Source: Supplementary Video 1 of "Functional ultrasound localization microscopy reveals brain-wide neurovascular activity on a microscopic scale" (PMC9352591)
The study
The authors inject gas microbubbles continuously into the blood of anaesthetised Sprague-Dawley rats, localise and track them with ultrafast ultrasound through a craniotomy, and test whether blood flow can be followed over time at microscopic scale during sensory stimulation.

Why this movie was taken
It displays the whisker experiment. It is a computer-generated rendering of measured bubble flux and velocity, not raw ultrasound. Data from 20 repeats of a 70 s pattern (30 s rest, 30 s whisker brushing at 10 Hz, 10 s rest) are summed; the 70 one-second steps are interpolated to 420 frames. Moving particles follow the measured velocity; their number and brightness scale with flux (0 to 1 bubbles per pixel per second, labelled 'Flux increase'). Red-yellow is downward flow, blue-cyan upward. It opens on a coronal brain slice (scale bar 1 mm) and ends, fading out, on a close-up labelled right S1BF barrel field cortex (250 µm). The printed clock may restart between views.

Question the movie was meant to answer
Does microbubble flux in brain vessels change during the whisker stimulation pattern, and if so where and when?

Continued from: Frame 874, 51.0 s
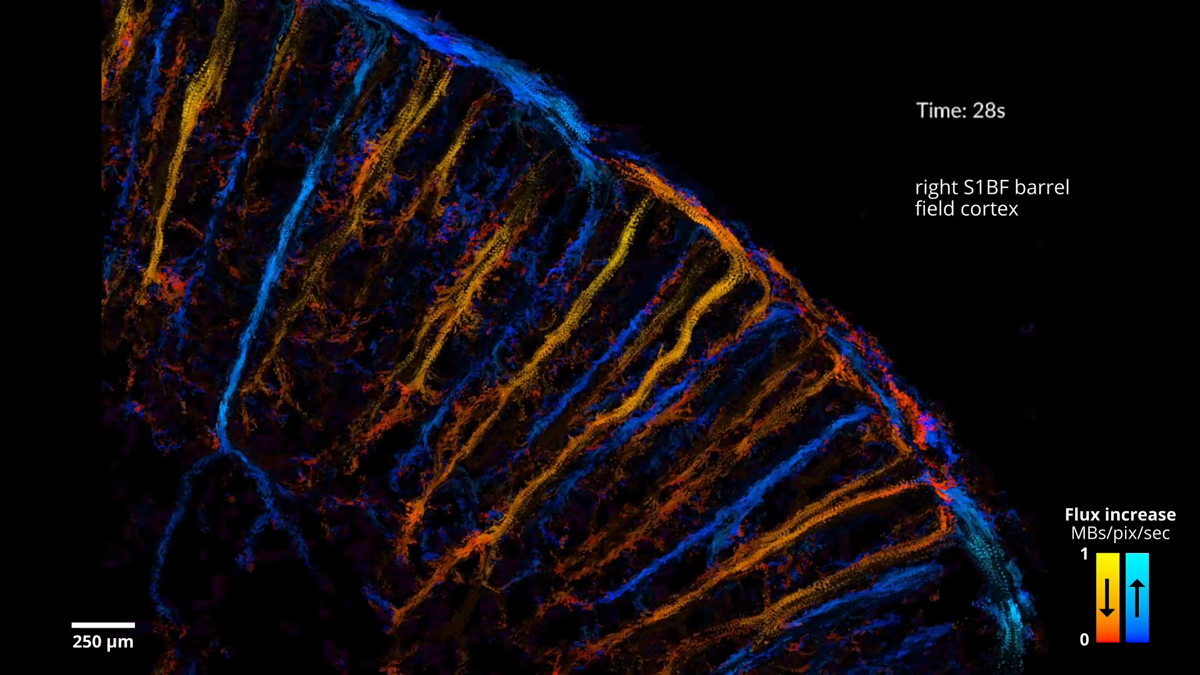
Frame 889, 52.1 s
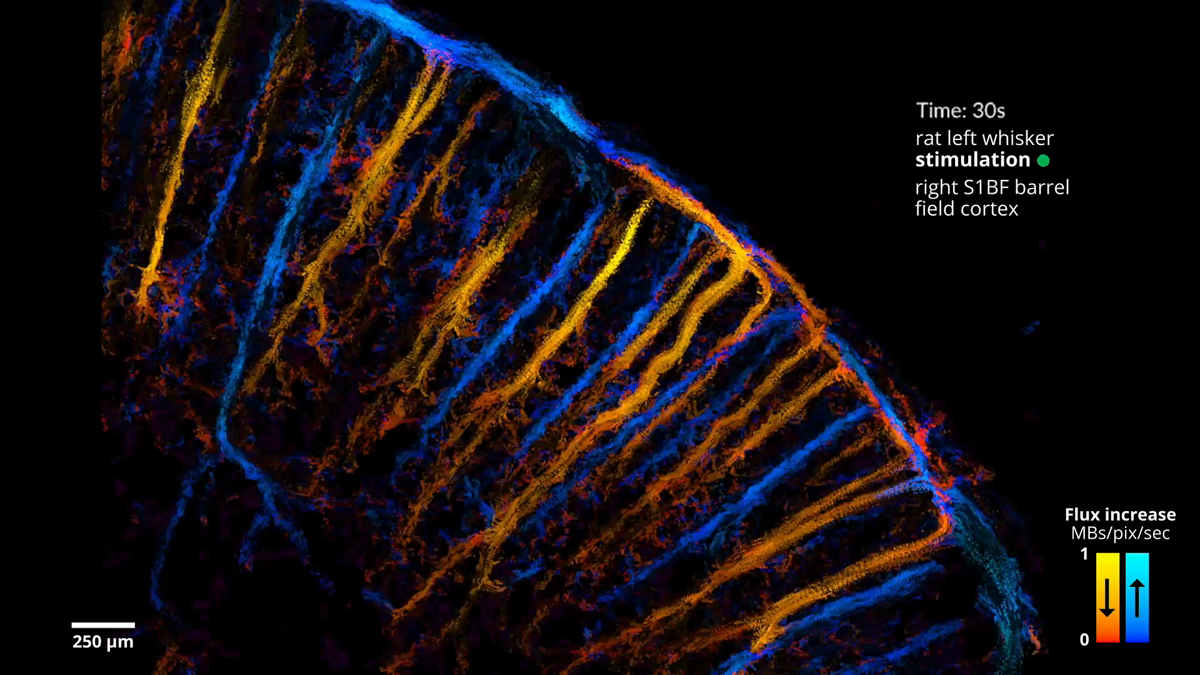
The barrel cortex begins taking in more blood around the onset of brushing. Between 28 and 30 s the feeder's branch point and its most medial penetrating arteriole each gain about half or more, and a previously faint arteriole beside them and the one just lateral to the ascending medial venule strengthen too, although the feeder's upstream stretch has not yet gained. Intervening venules fill into continuous outward streams, so supply and drainage rise together, unlike the mixed shifts at rest. The medial venule's trunk stays low, arguing against a general surge of bubbles.

Arteriolar smooth muscle has probably begun relaxing; in rodents, flow responses begin about 0.5 to 2 s after sensory input (PMC11369082). The gain before the stimulation mark is no evidence of anticipation, because each moment pools about five seconds of counts and so brings the response forward. The same pooling hides any arteriole-to-venule delay, and only persistence will exclude chance.

Laterally, inward streams strengthen while the ascending surface vessel fades and the descending surface flow beside it fills, so the blood entering them now probably comes mainly from the feeder's side.

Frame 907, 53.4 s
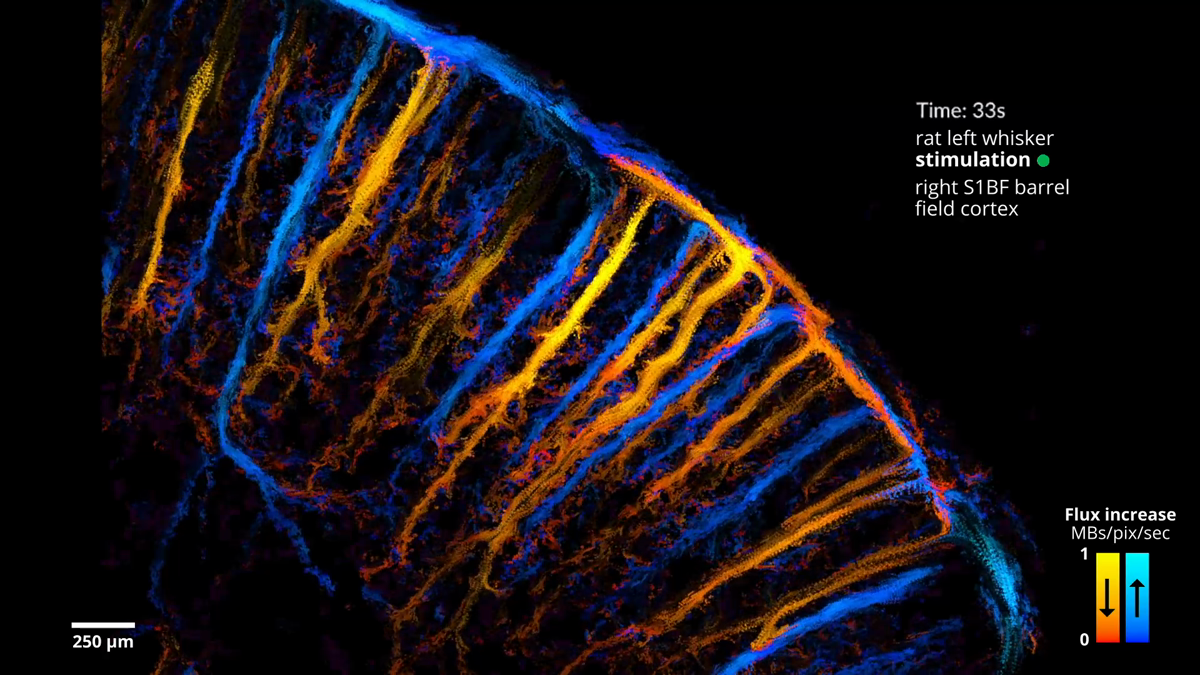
The barrel cortex sustains and concentrates its extra supply in the first three seconds of brushing. The surface feeder brightens where it divides by 31 to 32 s, and its most medial penetrating arteriole carries high flux progressively deeper by 33 s, as expected if relaxed smooth muscle along this branch has lowered its resistance and sends more blood toward the middle layers, where whisker input from the thalamus is known to be dense.

The venules on the medial side of these arterioles fill together with them, while the one on the lateral side, which curves into the surface, strengthens mainly from 32 s. The medial surface vein fills further as well, so the added inflow is reaching the drainage side. This mixed order, blurred by the pooling, does not measure capillary transit.

Recruitment is not uniform. The previously faint arteriole eases after 30 s to near the top of its resting range, so its response is not yet clear. Lateral inward streams also weaken while the ascending surface vessel strengthens, so the border arterioles do not hold the gain. The medial venule's trunk refills, so its low flow at onset was transient.

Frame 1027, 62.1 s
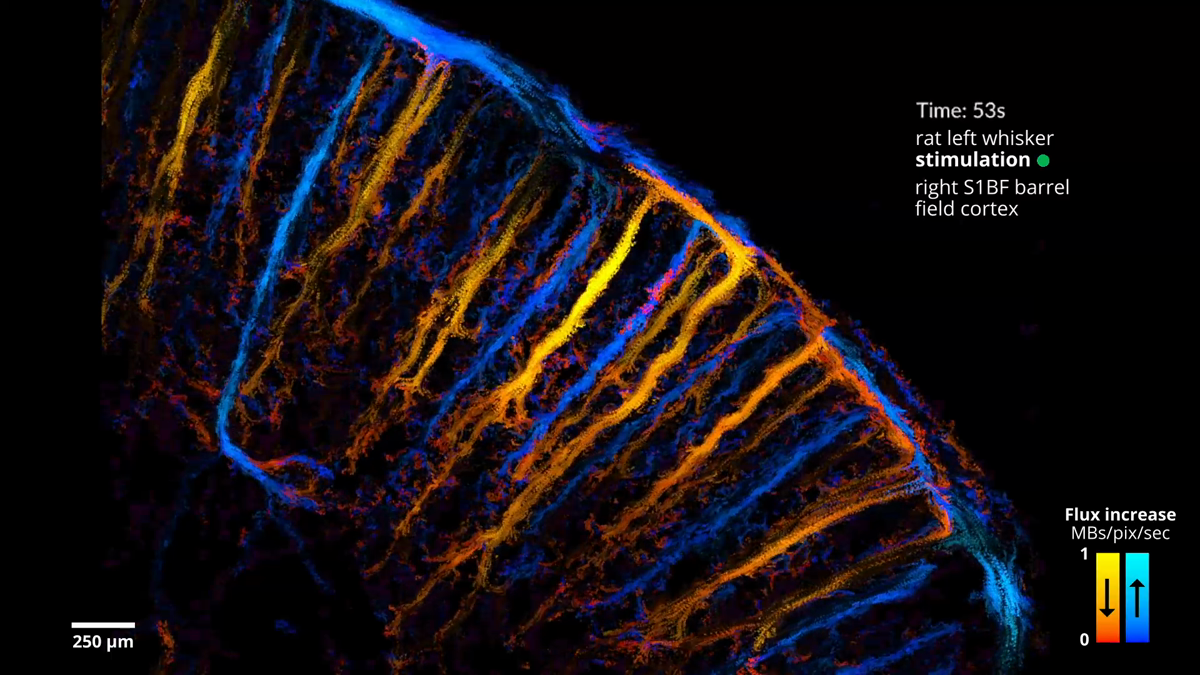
The barrel cortex keeps its extra supply for at least 20 s of brushing, but vessels share it unevenly. The surface feeder's branch point stays strongly perfused through 47 s, and its most medial penetrating arteriole still carries about three times its mean resting signal at 53 s. This persistence, which the rest-period fluctuations lacked, supports maintained smooth-muscle relaxation driven by continuing neural activity. The medial surface vein stays nearly doubled throughout, so it is carrying the added flow away.

The next arteriole off the feeder peaks around 40 to 43 s, then eases by 53 s, and the venule that curves into the surface beside this group loses flux after 40 s. Less inflow and less drainage together suggest partial vascular re-tightening or neuronal adaptation, though sparse bubbles remain possible. The venule medial to the strongest arteriole instead fluctuates, refilling near 47 s and easing by 53 s.

The faint arteriole stays around twice its mean resting signal and by 50 s fills into a strong forked stream, so it is recruited as well, strengthening late. Medially, the arteriole beside the large venule peaks near 36 to 38 s and weakens by 43 s, and that venule dips at 44 to 46 s before refilling. Both average more than twice their resting signal, so they share the response but follow it loosely.

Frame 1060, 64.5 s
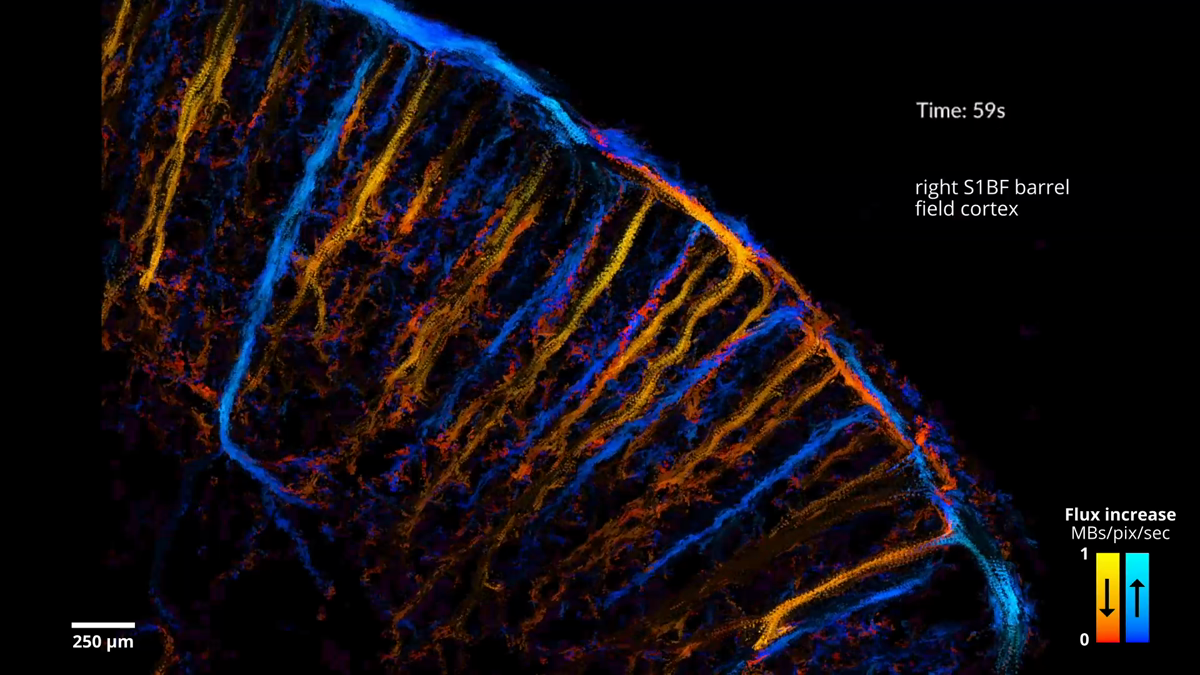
The barrel cortex is withdrawing its extra arterial supply before the stimulation mark disappears. The most medial arteriole off the feeder loses flux progressively from 54 to 58 s, and its deeper reach fades too. A large arteriole further lateral also weakens. Since each moment pools about five seconds of counts, and the rise likewise began before the mark, much of this early fall probably belongs to the end of brushing. The central streams fall somewhat more than the early rise would predict, so some neuronal adaptation, with smooth muscle regaining tone, remains possible.

The withdrawal is uneven. The feeder's branch point stays strong until about 58 s, while a slender branch beside its main arteriole strengthens from 53 to 57 s and then fades, and a more lateral one fills from 56 s. Blood may be shifting between sister branches, but sparse bubbles could mimic this.

Drainage does not fall in step: the venule curving into the surface beside this group refills from 57 s, another lateral to it strengthens by 59 s, and the medial surface vein stays well above rest. Slow venous emptying is possible, but the medial venule also strengthens slightly, so this is not clearly a barrel-field effect.

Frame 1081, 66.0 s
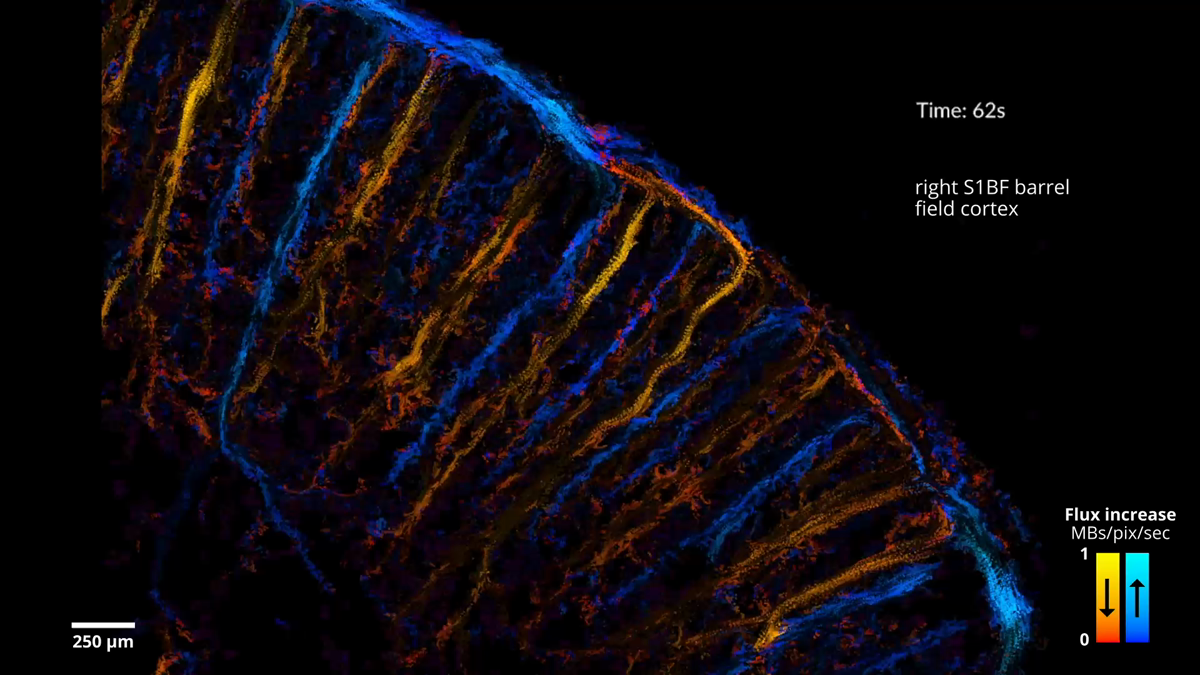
The barrel cortex loses much of its remaining extra supply as brushing ends at 60 s. The slender sister branch and the more lateral branch at the feeder's division fade from 60 to 61 s. By 62 s the feeder has thinned and mainly fills two penetrating arterioles, the most medial one and the one it bends into. The surface stream lateral to them has weakened too. With the neuronal drive gone, arteriolar smooth muscle is probably regaining tone, reducing flow through these branches.

Drainage follows: the venule curving into the surface dims mainly by 62 s and the medial surface vein begins to fall, though the five-second pooling prevents any measure of delay. The medial venule also fades, but an arteriole medial to it holds or slightly strengthens, arguing against a uniform loss of bubbles.

The most medial feeder arteriole keeps about half its stimulated flux in its upper part after brushing. It carried as much at its resting peaks, so this is not necessarily a prolonged response.

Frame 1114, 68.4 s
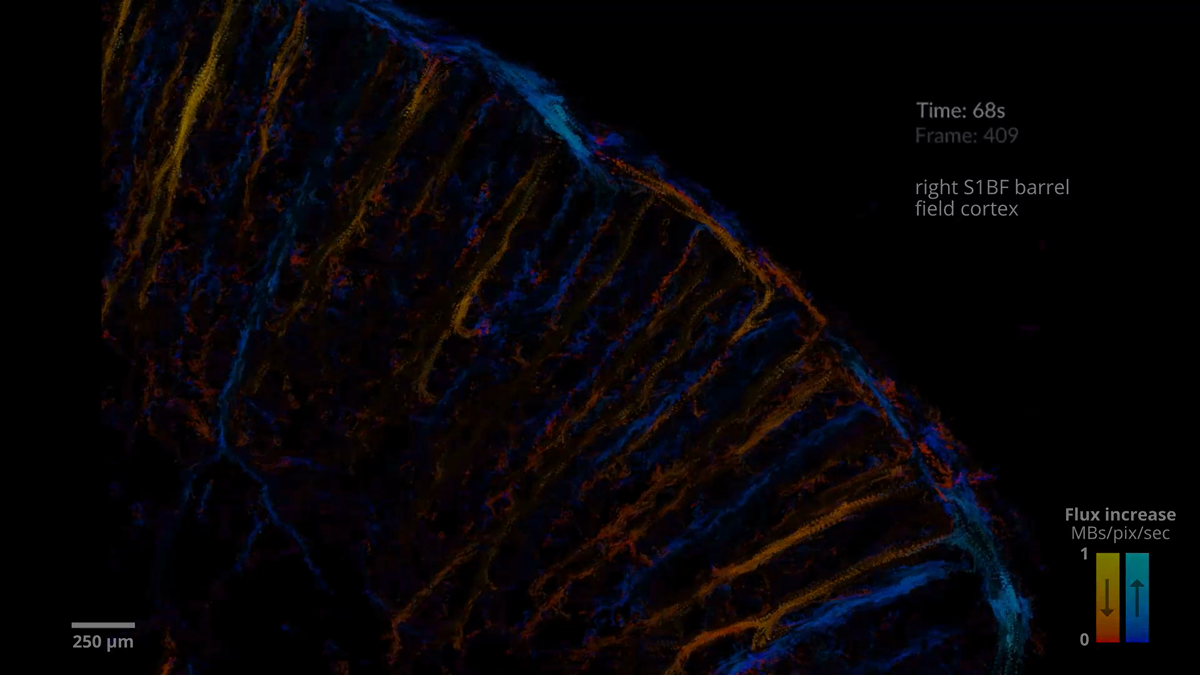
The barrel cortex gives up the extra supply left in its central arterioles within about five seconds of brushing ending. The feeder's most medial arteriole loses flux steadily from 62 s and is faint by 66 s, and the one the feeder bends into thins over the same period. The outward stream medial to them breaks into fragments from 64 s, and the medial surface vein, nearly doubled during brushing, is back at its resting level by 64 to 66 s, so drainage falls with supply. Arteriolar smooth muscle has probably regained tone now that neuronal drive has stopped.

Between 64 and 66 s, still before the fade, the central arterioles and their venules all lie within their resting range, so the response has ended as far as these fluctuating counts can show. Bubbles have not run short: inward and outward streams near the lateral border strengthen over the same seconds. The ascending surface vessel at that border carries on average no more during brushing than at rest, so it marks tissue or territory outside the response.

After about 66 s everything dims together as the rendering fades out, so any later undershoot cannot be judged.

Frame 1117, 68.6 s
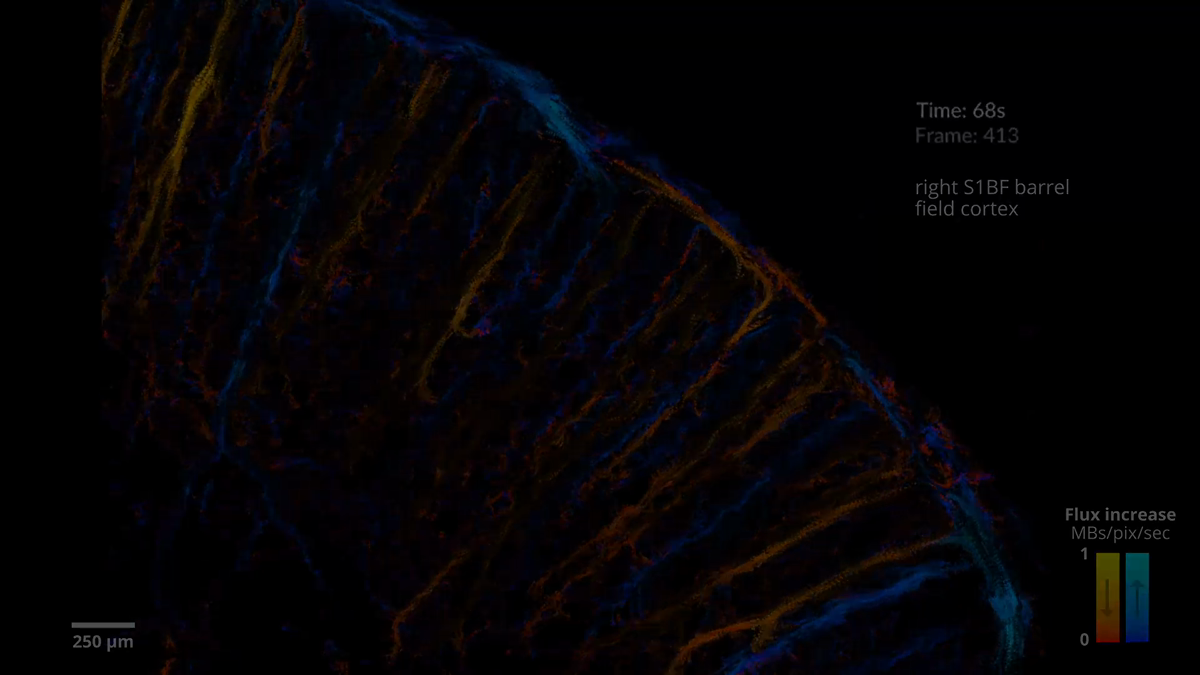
The barrel cortex shows no further change in blood supply that can be separated from the final fade. Inward and outward streams, surface vessels and even the labels dim together while the clock stays at 68 s. The central arterioles had already come back into their resting range before the fade began, so this dimming adds nothing about recovery.

The remaining streams clarify the lateral plumbing. The ascending surface vessel gives off a side branch that continues into an inward stream, and it narrows along its direction of flow, as an artery does when it loses blood to branches. The neighbouring outward stream appears to stop short of it, so a pial artery is the likelier identity. The medial feeder flows toward this vessel from the other side, so two arterial territories may meet at the surface, though overlap within the slice could mimic these connections.

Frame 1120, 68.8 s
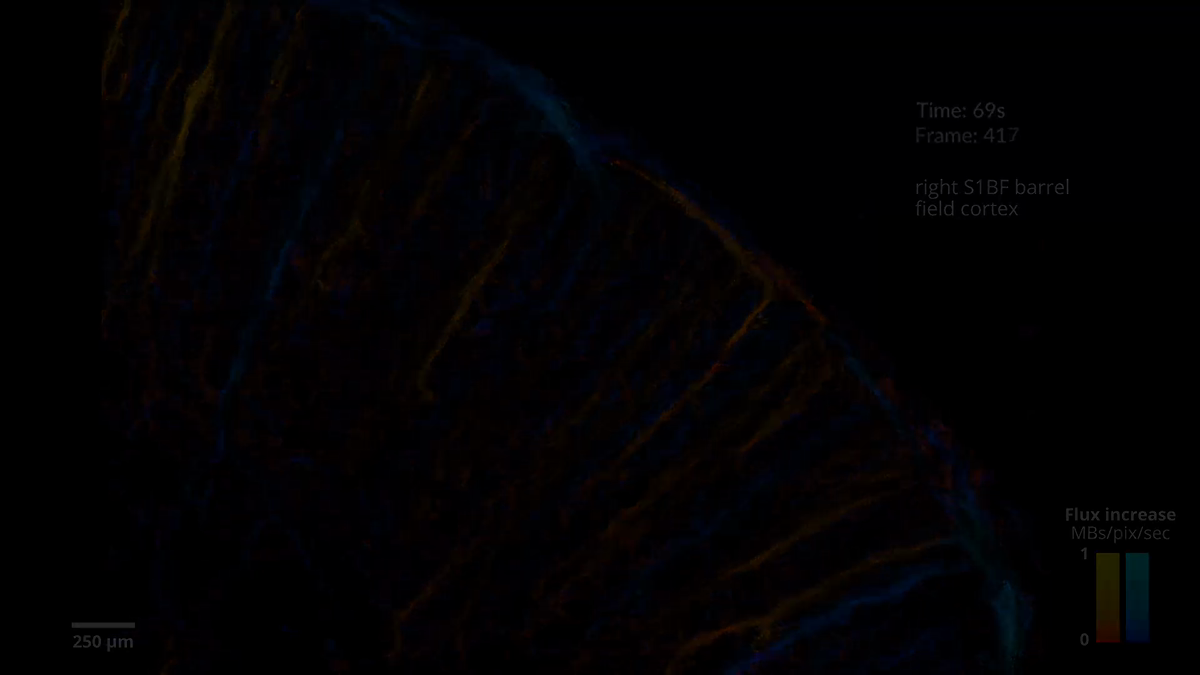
The barrel cortex shows no new change in blood supply: every vessel dims along with the labels as the rendering fades out, so none of this loss reflects vascular tone. The clock reaches 69 s, about nine seconds after brushing. The relative pattern holds, with the feeder still bending into a penetrating arteriole while the medial surface vein and lateral ascending vessel stay filled. Residual flow in that arteriole fits ordinary resting supply, since it had returned to its resting range before the fade.

Across the movie, flux rises around stimulus onset in the right barrel field and in the surface vein leaving it, persists unevenly through much of the brushing, and is back in its resting range within about five seconds of its end. Local arteriolar relaxation driven by neural activity is the likeliest explanation, though the movie shows bubble flux, not neurons, muscle tone or vessel diameter.

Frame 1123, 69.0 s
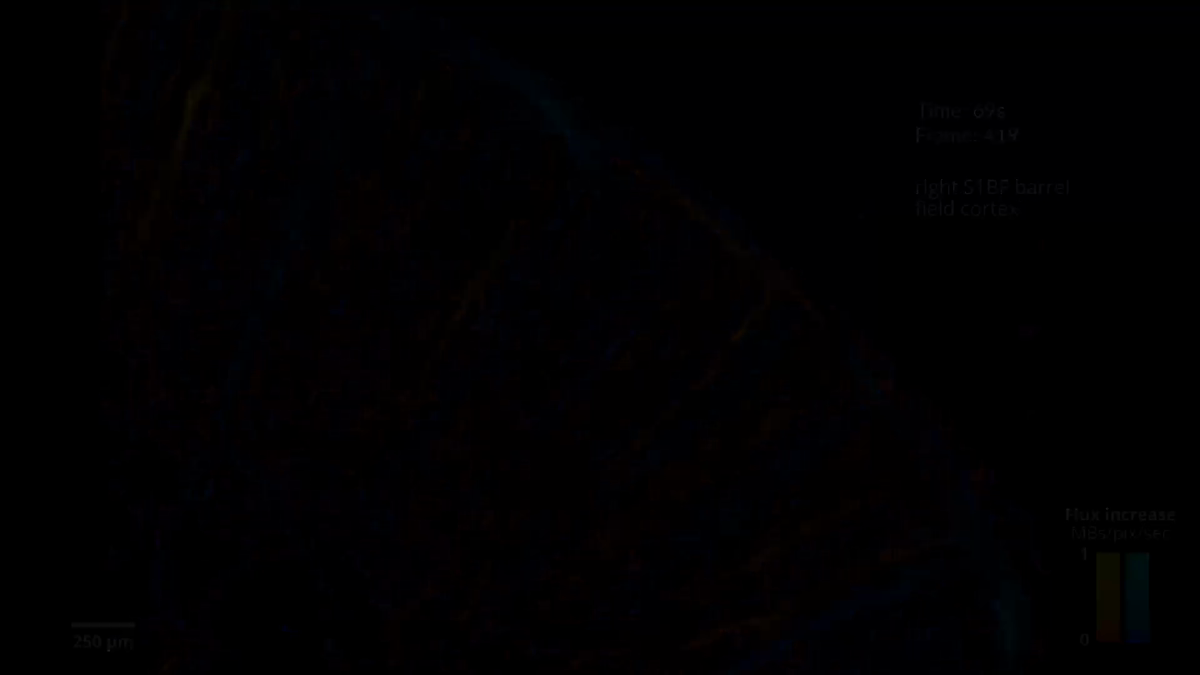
The barrel cortex shows no readable change in its blood supply. Within the same clock second, 69 s, every arteriole and venule dims along with the labels and flux scale, so the rendering is fading out rather than vessels constricting. The finer streams break up into blocks at this brightness, which says nothing about capillary flow.

The last vessels to stay visible are those that were already carrying the most bubbles: the medial surface vein, a penetrating arteriole medial to the large venule, the lateral ascending vessel, and short stretches of the feeder and the arteriole it bends into. Most of these lie at or beyond the margins of the responding group, so their persistence reflects high flux near the end of the recording, not a lasting whisker response. The central arterioles had returned to their resting range before the fade; what remains unknown is whether their flow later dipped below it.

